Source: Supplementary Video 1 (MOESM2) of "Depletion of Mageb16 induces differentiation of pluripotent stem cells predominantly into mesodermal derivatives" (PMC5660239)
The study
The authors stably knock down Mageb16, a gene highly expressed in undifferentiated mouse embryonic stem cells (CGR8 line), with a short hairpin RNA. They let knockdown (KD), scrambled-shRNA control (SCR) and wild-type cells differentiate at random as hanging-drop embryoid bodies (EBs) for up to 22 days, and compare gene expression.

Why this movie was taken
It is one of two representative videos used to monitor contractile foci in SCR and KD EBs at about day 13 (the text says both 12 and 13 days). The caption says scrambled control, but both videos carry the same caption, so one may be mislabelled and KD cannot be excluded. Single greyscale view, apparently transmitted light, with no fluorescent marker shown; the large rounded bodies are EBs. A black line without a printed length appears in the first frame. Frame interval, real duration and scale are not given.

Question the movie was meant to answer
Do these EBs show any contractile activity, and if so where, how often and in how many of them?

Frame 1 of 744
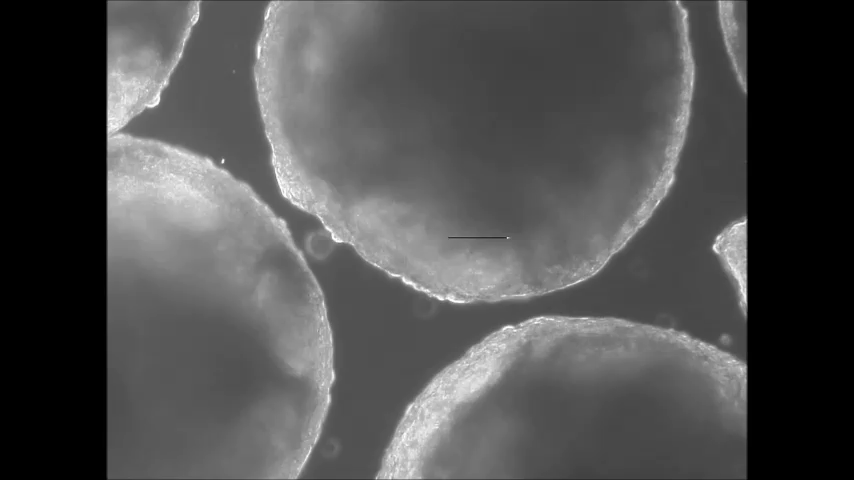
These are embryoid bodies, balls of mouse embryonic stem cells left to differentiate at random for about 13 days. In such aggregates an endoderm-like epithelium usually forms on the surface, while inner cells give rise to derivatives of all three germ layers. Some mesoderm becomes cardiomyocytes: pacemaker-like cells depolarise spontaneously, gap junctions spread the excitation, and calcium release makes sarcomeres shorten, so a patch beats and tugs on its neighbours. The experiment asks whether such foci are present, where they lie and how often they fire, as a readout of cardiac differentiation with or without Mageb16; which line is shown remains uncertain.

Parts of about six bodies are in view, all well past loose aggregation. Each large body has a compact, continuous, textured cell rim around a dark interior, where thick tissue probably blocks the light; a dead or fluid-filled core cannot be judged from this. The central body's margin is scalloped where surface cells bulge on the side facing its left neighbour, and elsewhere smooth. The left body appears to touch the one above it, so a beat could pass mechanically between them. Cardiomyocytes cannot be identified without a marker, and one still frame cannot show beating; only repeated, local shortening would reveal it.

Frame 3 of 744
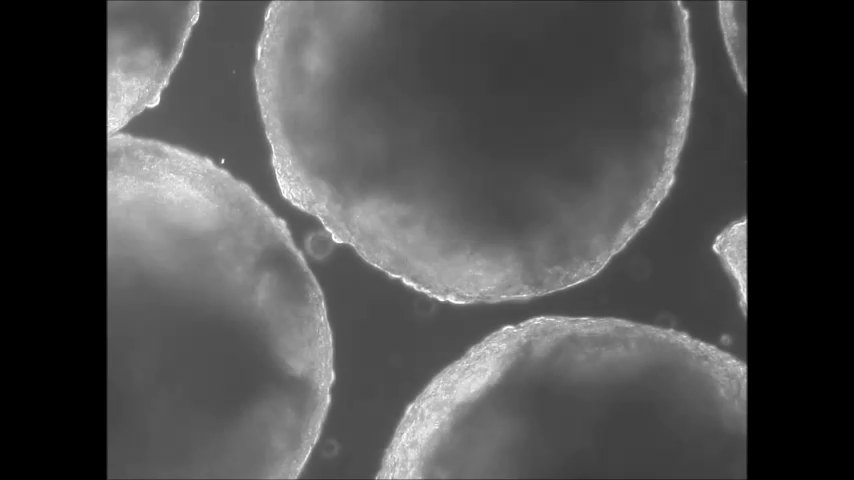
The central embryoid body shifts over these two frame steps while its neighbours hold nearly still. Its left flank, its scalloped margin facing the left body and its far flank all settle together toward the lower body, by about 0.2% of its diameter; the left body, its touching neighbour and the lower body move far less. A move confined to one body argues against stage shake. It would fit tissue relaxing at the end of a beat: calcium is pumped out of the cytosol, sarcomeres let go and the wall springs back. A single passive settling is equally possible until the same body repeats it.

The whole field, medium included, also darkens slightly, which is an exposure or encoding change and not muscle. The surface cells on the scalloped side keep their arrangement. Stillness in the other bodies says little yet, since beating patches typically rest between beats while the membrane drifts back to threshold.

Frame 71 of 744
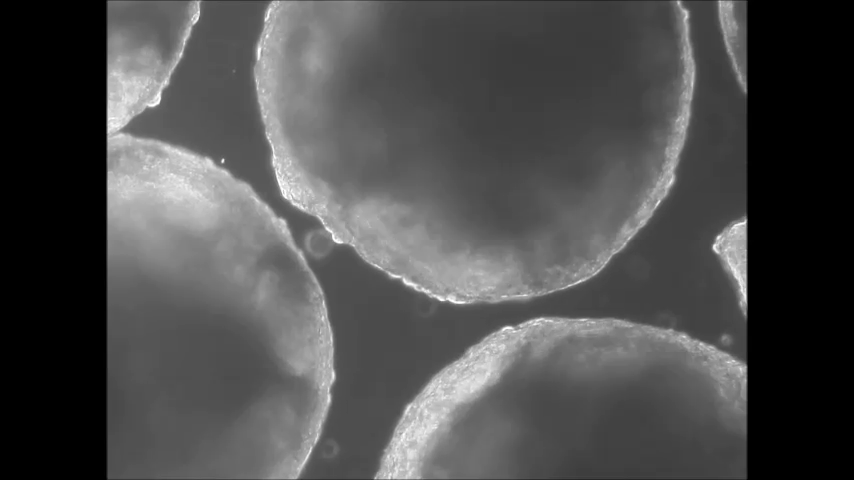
Several embryoid bodies contract repeatedly, each at its own moments, so beating muscle is not confined to one of them. The lower body jerks at about frames 5, 39 and 71: its upper margin draws away from the central body, by up to 0.4% of that body's diameter, while its left flank pushes outward. The upper margin moves much farther than the far flank, so the wall flexes and does not simply shift as a block, as expected if cardiomyocytes squeeze a nearly constant volume. Each jerk is largely over about two frames after its peak.

The left body pushes its free flank outward at about 23, 45 and 71, and the central body jerks away from the lower one at about 29, 51 and 65. At about 25 and 63 the left body swings together with the neighbour it touches, a mechanical link across the contact. Muscle remains inferred, but repeated, body-specific twitches with fast recoil are hard to explain by stage drift or slow medium flow.

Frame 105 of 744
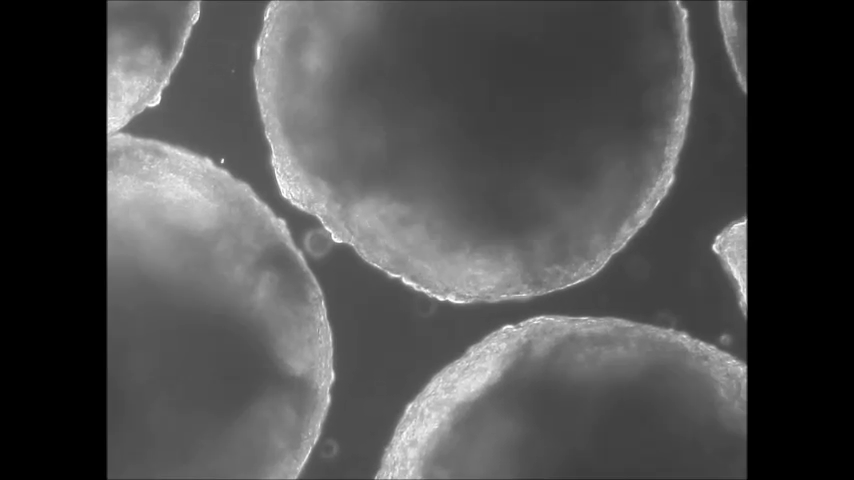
The lower embryoid body relaxes within about two frames of its jerk at frame 71 and beats again at about frame 99, and three other bodies beat as well. The left body pushes its flank outward at about 95, then swings together with its touching neighbour at about 99. That neighbour's rim edges outward a few frames beforehand, as it did before the earlier joint swings, so the pull may start in the neighbour and cross the contact. The body beyond the central body's right flank jerks once at about 103.

The interval ends with the central body caught in a contraction: by frame 105 its whole visible rim has jumped away from the lower body, moving most near the upper end of its right flank. The focus may therefore lie toward that side or outside the field. Because the bodies twitch separately, each probably has its own pacemaker-like cells, with excitation spread by gap junctions within a body and not between bodies.

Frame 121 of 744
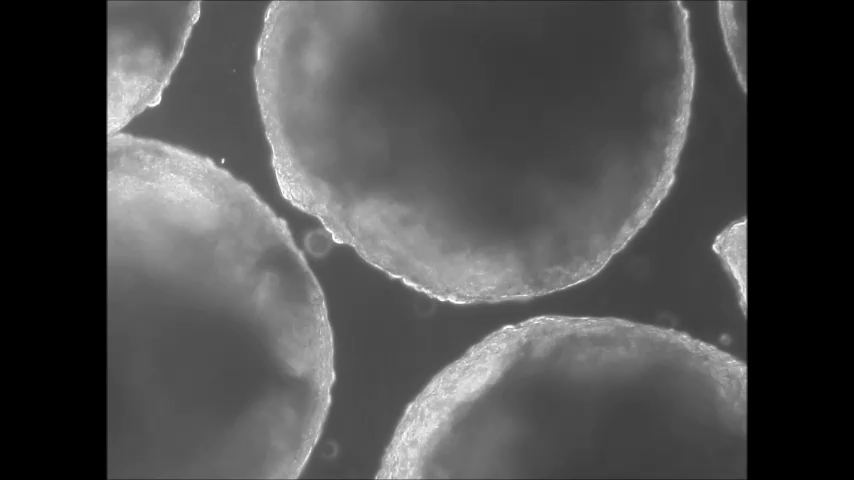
The embryoid bodies are not all at rest: the central body relaxes and then the left body contracts. The central rim, displaced at frame 105, is almost back two frames later and stays there, the quick recoil expected when calcium is cleared and stretched tissue springs back. The lower body stays quiet throughout, so its cardiomyocytes are probably between beats.

At frame 121 the left body's free flank pushes outward, toward the gap it shares with the other bodies, while the central and lower bodies hold their positions. This is the same outward push, about 0.2% of the central body's diameter, that the left body has made roughly every 22 to 28 frames, which suggests a fairly regular pacemaker. Its surface cells move together without a local pucker, so the shortening tissue probably lies deeper or outside the field.

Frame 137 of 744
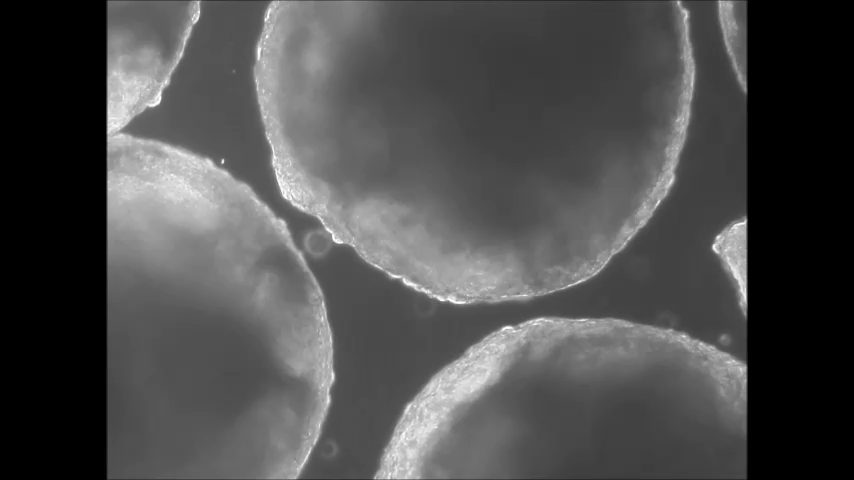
The lower embryoid body beats twice in quick succession, at about frames 127 and 137, after gaps of 28 to 34 frames between its earlier beats. Both times its upper margin draws away from the central body and its left flank pushes outward. A close pair could come from a second pacemaker-like group, an early extra beat, or irregular firing of one immature focus; the movie cannot separate these. The second jerk is larger than the first, although beats this brief can be caught off their peak.

The left body relaxes from its push at frame 121 over the first few frames and does not contract again here. The central body holds still, so the two jerks belong to the lower body and not to movement of the dish. Its upper margin moves farther than its far flank, so the body changes shape as well as position, which favours contraction over rocking, though the muscle itself stays hidden.

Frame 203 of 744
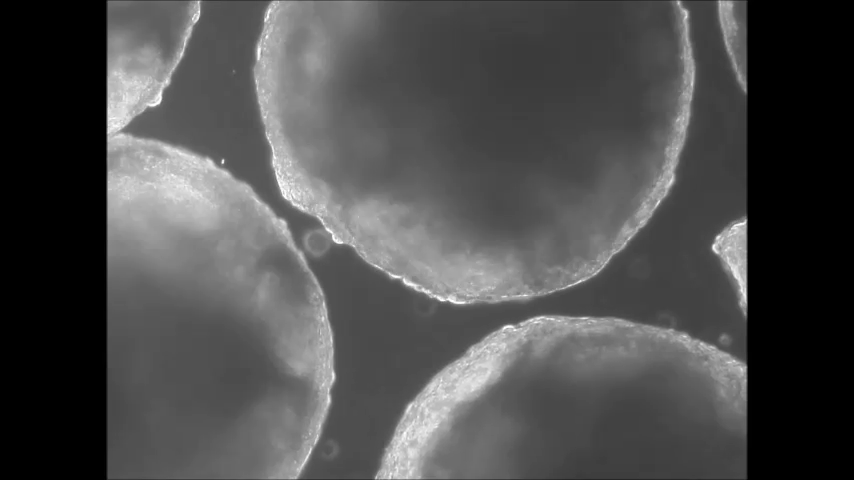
The lower embryoid body relaxes quickly after frame 137 and beats again at about frames 165 and 189, and the other bodies keep beating on schedules of their own. The left body pushes its free flank outward at about 149 and 177 and again at the end, at 203, still roughly every 26 frames. At about 141 it is also swung along with its touching neighbour. The central body jerks once, at about 161, and the body beyond its right flank moves slightly at about 201.

The left body therefore shows two movements in different directions: its own regular outward push, and a rarer swing shared with its neighbour. The shared swing relaxes more slowly, over about ten frames, against only a few for the other beats. That may reflect slower muscle, or the drag of moving two large bodies. The separate timings suggest one or more independent foci per body, with force but probably not excitation passed across the contact.

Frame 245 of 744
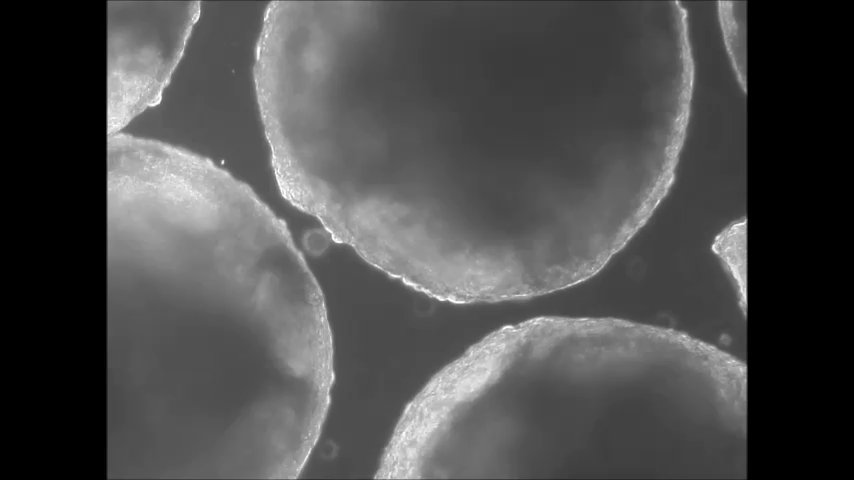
The lower embryoid body beats at about frames 213, 221 and 245, including another close pair eight frames apart, like the pair near frames 127 and 137. Between the pairs its beats come about 24 to 28 frames apart, so a fairly steady pacemaker with an occasional early beat, or a second focus, would explain the pattern. Each time the upper margin draws away from the central body and the left flank pushes outward.

The left body contracts at about 227, keeping its near-regular spacing, and swings with its touching neighbour at about 209. The central body beats at about 211 and again at 245, when it jerks in the same frames as the lower body. Since these two usually fire apart, the overlap is probably coincidence and no sign that excitation passes between them. Cardiomyocytes remain unseen, but distinct rhythms in separate bodies are hard to explain by stage movement.

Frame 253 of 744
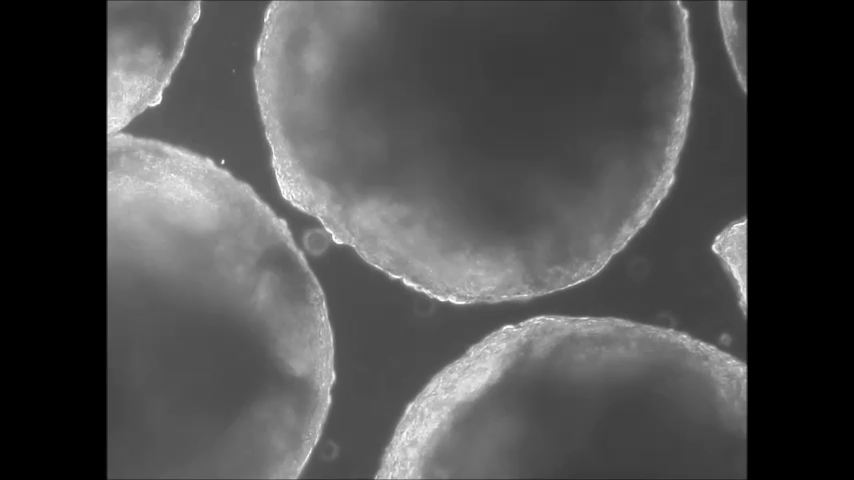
The lower and central embryoid bodies both relax within about two frames of their contractions at frame 245, and then the left body contracts at 253. In the lower body the upper margin returns toward the central body and the left flank eases inward; in the central body the whole visible rim settles back. Relaxation this fast suits cardiomyocytes whose calcium is pumped back into the sarcoplasmic reticulum, so that sarcomeres let go and the elastic wall springs back.

The left body's free flank is clearly pushed outward in the last frame, while its touching neighbour moves only slightly and the lower and central bodies stay at rest. It fires 26 frames after its previous beat, in line with its steady rhythm. Muscle shortening is still inferred from the moving wall, since the dense core hides the focus.

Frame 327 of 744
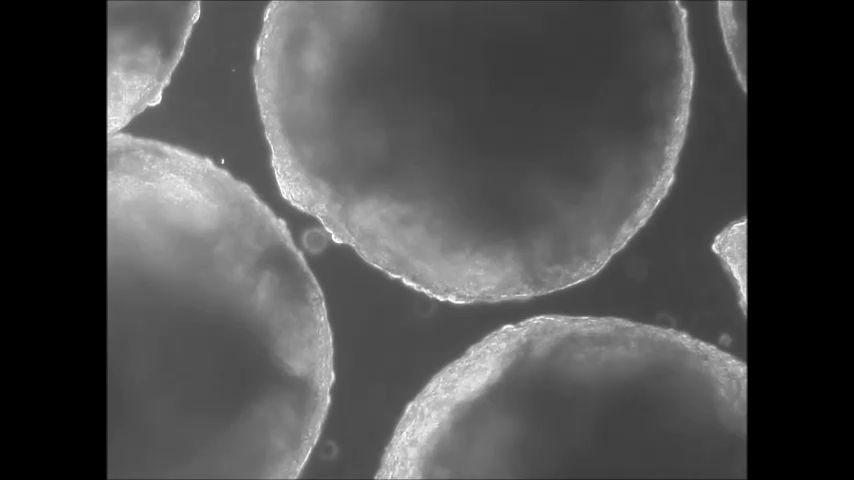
The lower embryoid body beats three times here, at about frames 269, 287 and 315, each time drawing its upper margin away from the central body and recovering within a few frames. The left body pushes its free flank outward at about 277, 299 and 323, now 22 to 24 frames apart, a slightly shorter cycle than near the start. It also swings with its touching neighbour at about 271 and 321. In both swings the neighbour's rim edges outward some six frames earlier, so the shared movement probably starts there.

The central body contracts at about 289 and again at 327, where the interval ends with its rim displaced away from the lower body. So at least three bodies, and probably the neighbour as well, carry their own contractile foci. The round particle in the cleft between the central and left bodies jolts with the shared swings, because the moving wall stirs the medium; its slow creep between jolts is not muscle.

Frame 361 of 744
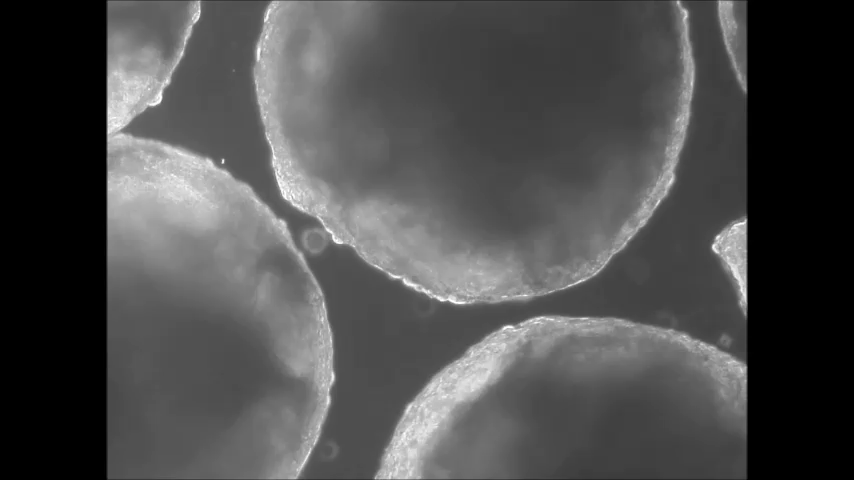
The central embryoid body relaxes within two frames of its contraction at frame 327, and the lower body then beats at about frames 335 and 361. At the end its upper margin is drawn away from the central body and its left flank sits outward, the same deformation as in every earlier beat, so the same muscle probably pulls on the same wall each time. The spacing of 26 frames is close to its usual cycle, apart from the earlier close pairs.

The left body contracts once, at about 345, 22 frames after its last beat, pushing its free flank outward and letting it return. The central body stays quiet after its recoil. Texture sharpens slightly across all the bodies near the end, which is an encoding change, but the lower body's wall moves while the other outlines stay in place, so that movement is real.

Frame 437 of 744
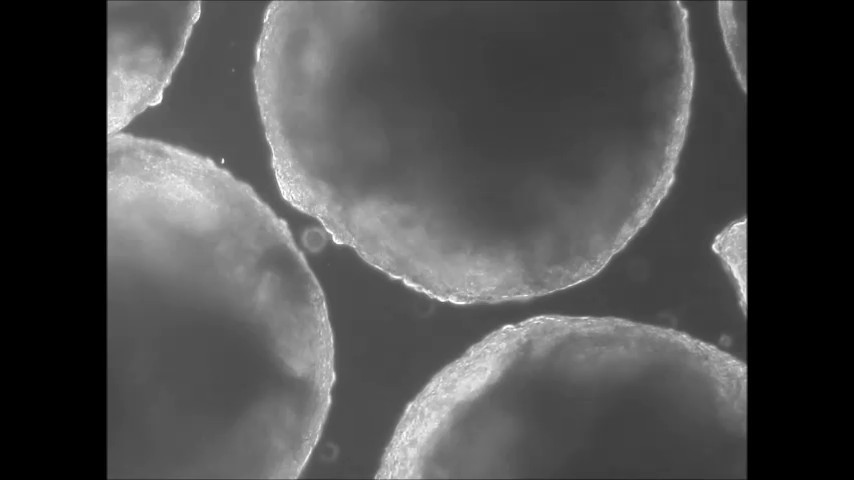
The lower embryoid body relaxes from its beat at frame 361 and contracts again at about frames 389, 397 and 423, with a third close pair eight frames apart. A second focus or an early extra beat could produce such pairs; immature cardiac tissue is known to vary its beat interval, and in murine cardiomyocyte layers the site where excitation starts can switch (PMC9541716).

The left body is the steadier pacemaker, pushing outward at about 367, 389, 413 and 437, every 22 to 24 frames, so this interval ends with its flank displaced. It also swings with its touching neighbour at about 391. The central body beats at about 371 and 407, and the body beyond its right flank jerks slightly at about 409. The cut-off piece of tissue at the field's edge shifts briefly near 427, once, which is too little to call a beat. The bodies keep different rhythms, so each probably holds its own focus.

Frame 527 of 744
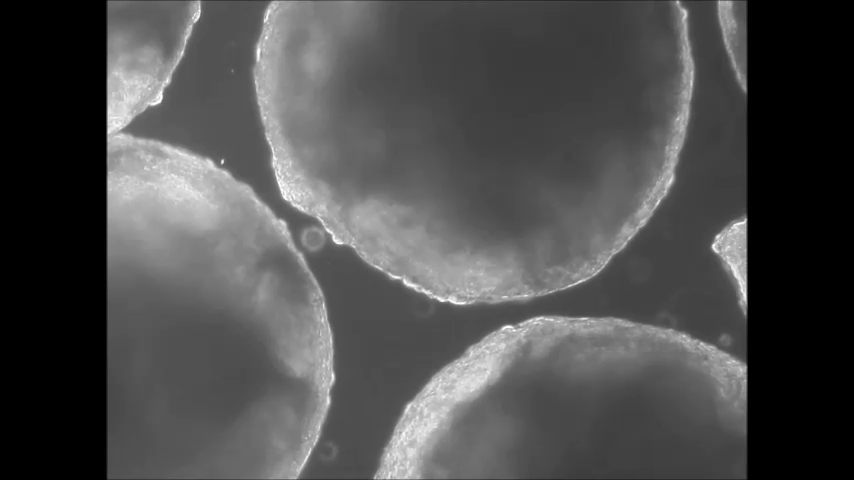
The lower embryoid body slows, beating at about frames 461, 493 and 527, some 32 to 38 frames apart against 24 to 28 earlier, and shows no close pair. Its focus may be firing more slowly because its pacemaker-like cells take longer to drift back to threshold, or because cooling on the microscope slows the ion channels and calcium pumps; temperature is not reported. The left body slows a little too, contracting at about 461, 489 and 517, now 24 to 28 frames apart, which would suit a shared cause such as cooling.

The central body beats at about 453, 501 and 525, the last two frames before the lower body's final jerk. The left body swings with its touching neighbour once, at about 477, and the body beyond the central one's right flank jerks at about 519. Each moving wall returns within a few frames, except in the shared swing, which relaxes more slowly.

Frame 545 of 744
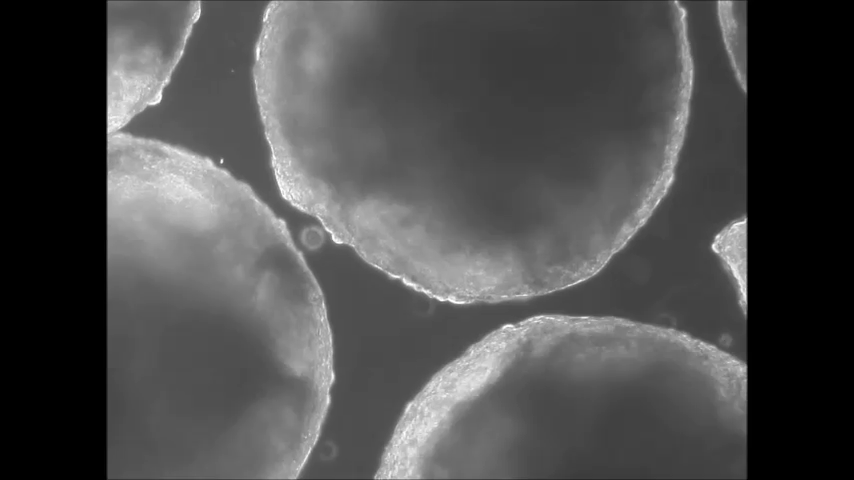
The lower embryoid body relaxes almost fully within two frames of its beat at frame 527 and then rests, while the central body contracts at the end. By frame 545 the whole visible rim of the central body has jumped away from the lower one, with the largest shift near the upper end of its right flank, as in its earlier beats. It fires 20 frames after its previous beat, sooner than its usual 35 to 45, so its pacemaker is irregular.

The left body also starts to swing with its touching neighbour in this last frame, after the neighbour's rim edged outward a few frames before. Two unconnected movements thus overlap: one in the central body, one shared across the contact. The lower body stays still through both, which argues against a knock to the dish. Calcium in the lower body's muscle is presumably low during this pause.

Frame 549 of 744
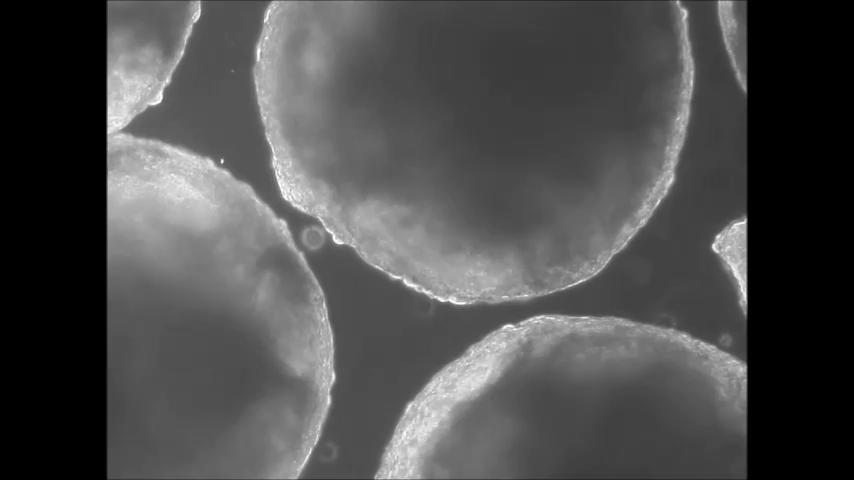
The central embryoid body relaxes as the left body contracts, so these four frames catch two bodies in opposite phases. The central rim is back at its resting outline two frames after its jerk at 545, the quick recoil expected once calcium is cleared and sarcomeres let go. The left body and its touching neighbour are still displaced in their shared swing at about frame 547.

By frame 549 the neighbour has recovered, and the left body's free flank is pushed outward in its own beat, 32 frames after the previous one. The left body thus makes both of its movements within a few frames: the slower swing shared across the contact, then its own outward push. The lower body stays at rest. Its stillness while neighbours move on either side supports local contraction in each body and not a disturbance of the medium or stage.

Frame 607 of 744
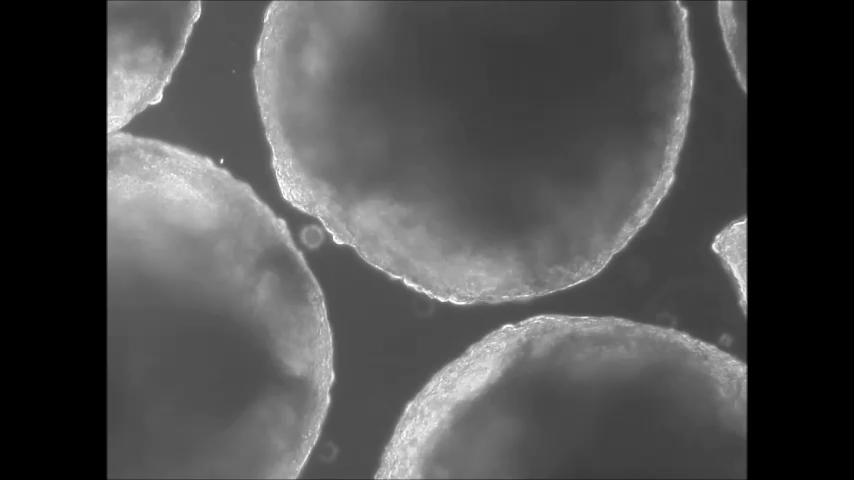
The lower embryoid body beats at about frames 561 and 597, still on its slower cycle of some 34 to 36 frames, each time drawing its upper margin down and pushing its left flank outward. The left body contracts once by itself, at about 581, 32 frames after its previous beat, so it too is slower than its earlier 22 to 28. Both bodies having slowed fits a common influence such as cooling, though none is recorded.

The central body contracts at about 577 and, weakly, at 599. The interval ends in a shared swing at frame 607: the left body and its touching neighbour move together, away from the lower body, while the central and lower bodies hold. The neighbour's rim had edged outward about six frames earlier, so its muscle probably pulls first and carries the left body through the contact. The round particle in the cleft is jolted at the same time by the moving wall.

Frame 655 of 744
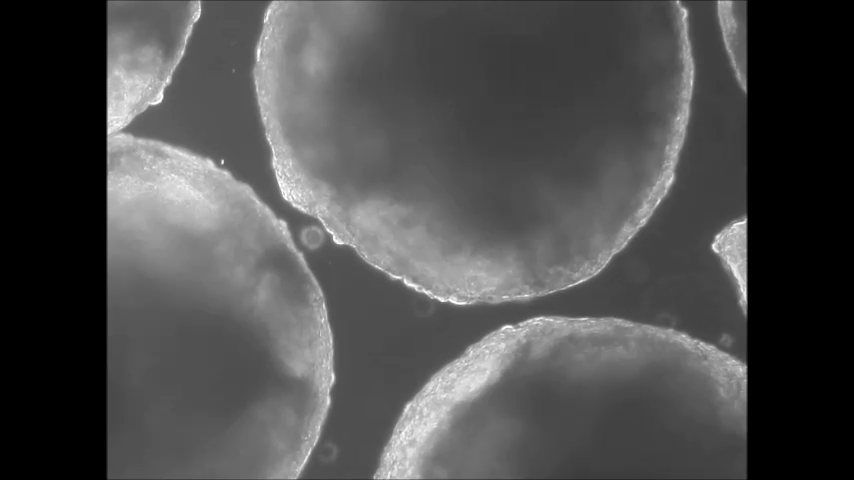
The lower embryoid body contracts at about frames 629 and 655, so the interval ends with its upper margin drawn away from the central body and its left flank pushed outward. The margin moves about 0.4% of the central body's diameter at most and the far flank much less, so the wall flexes, as a nearly constant-volume body would when squeezed by internal muscle. A shift of the whole body alone would not give such unequal movement.

The left body relaxes from its shared swing at 607 and beats by itself at about 611 and 645, 30 to 34 frames apart. The central body contracts at about 635. The three bodies again fire at separate moments and recover within a few frames. The slow cycle of the left body persists, while the lower body's interval has shortened again to 26 frames, so any common slowing influence is no longer evident in both.

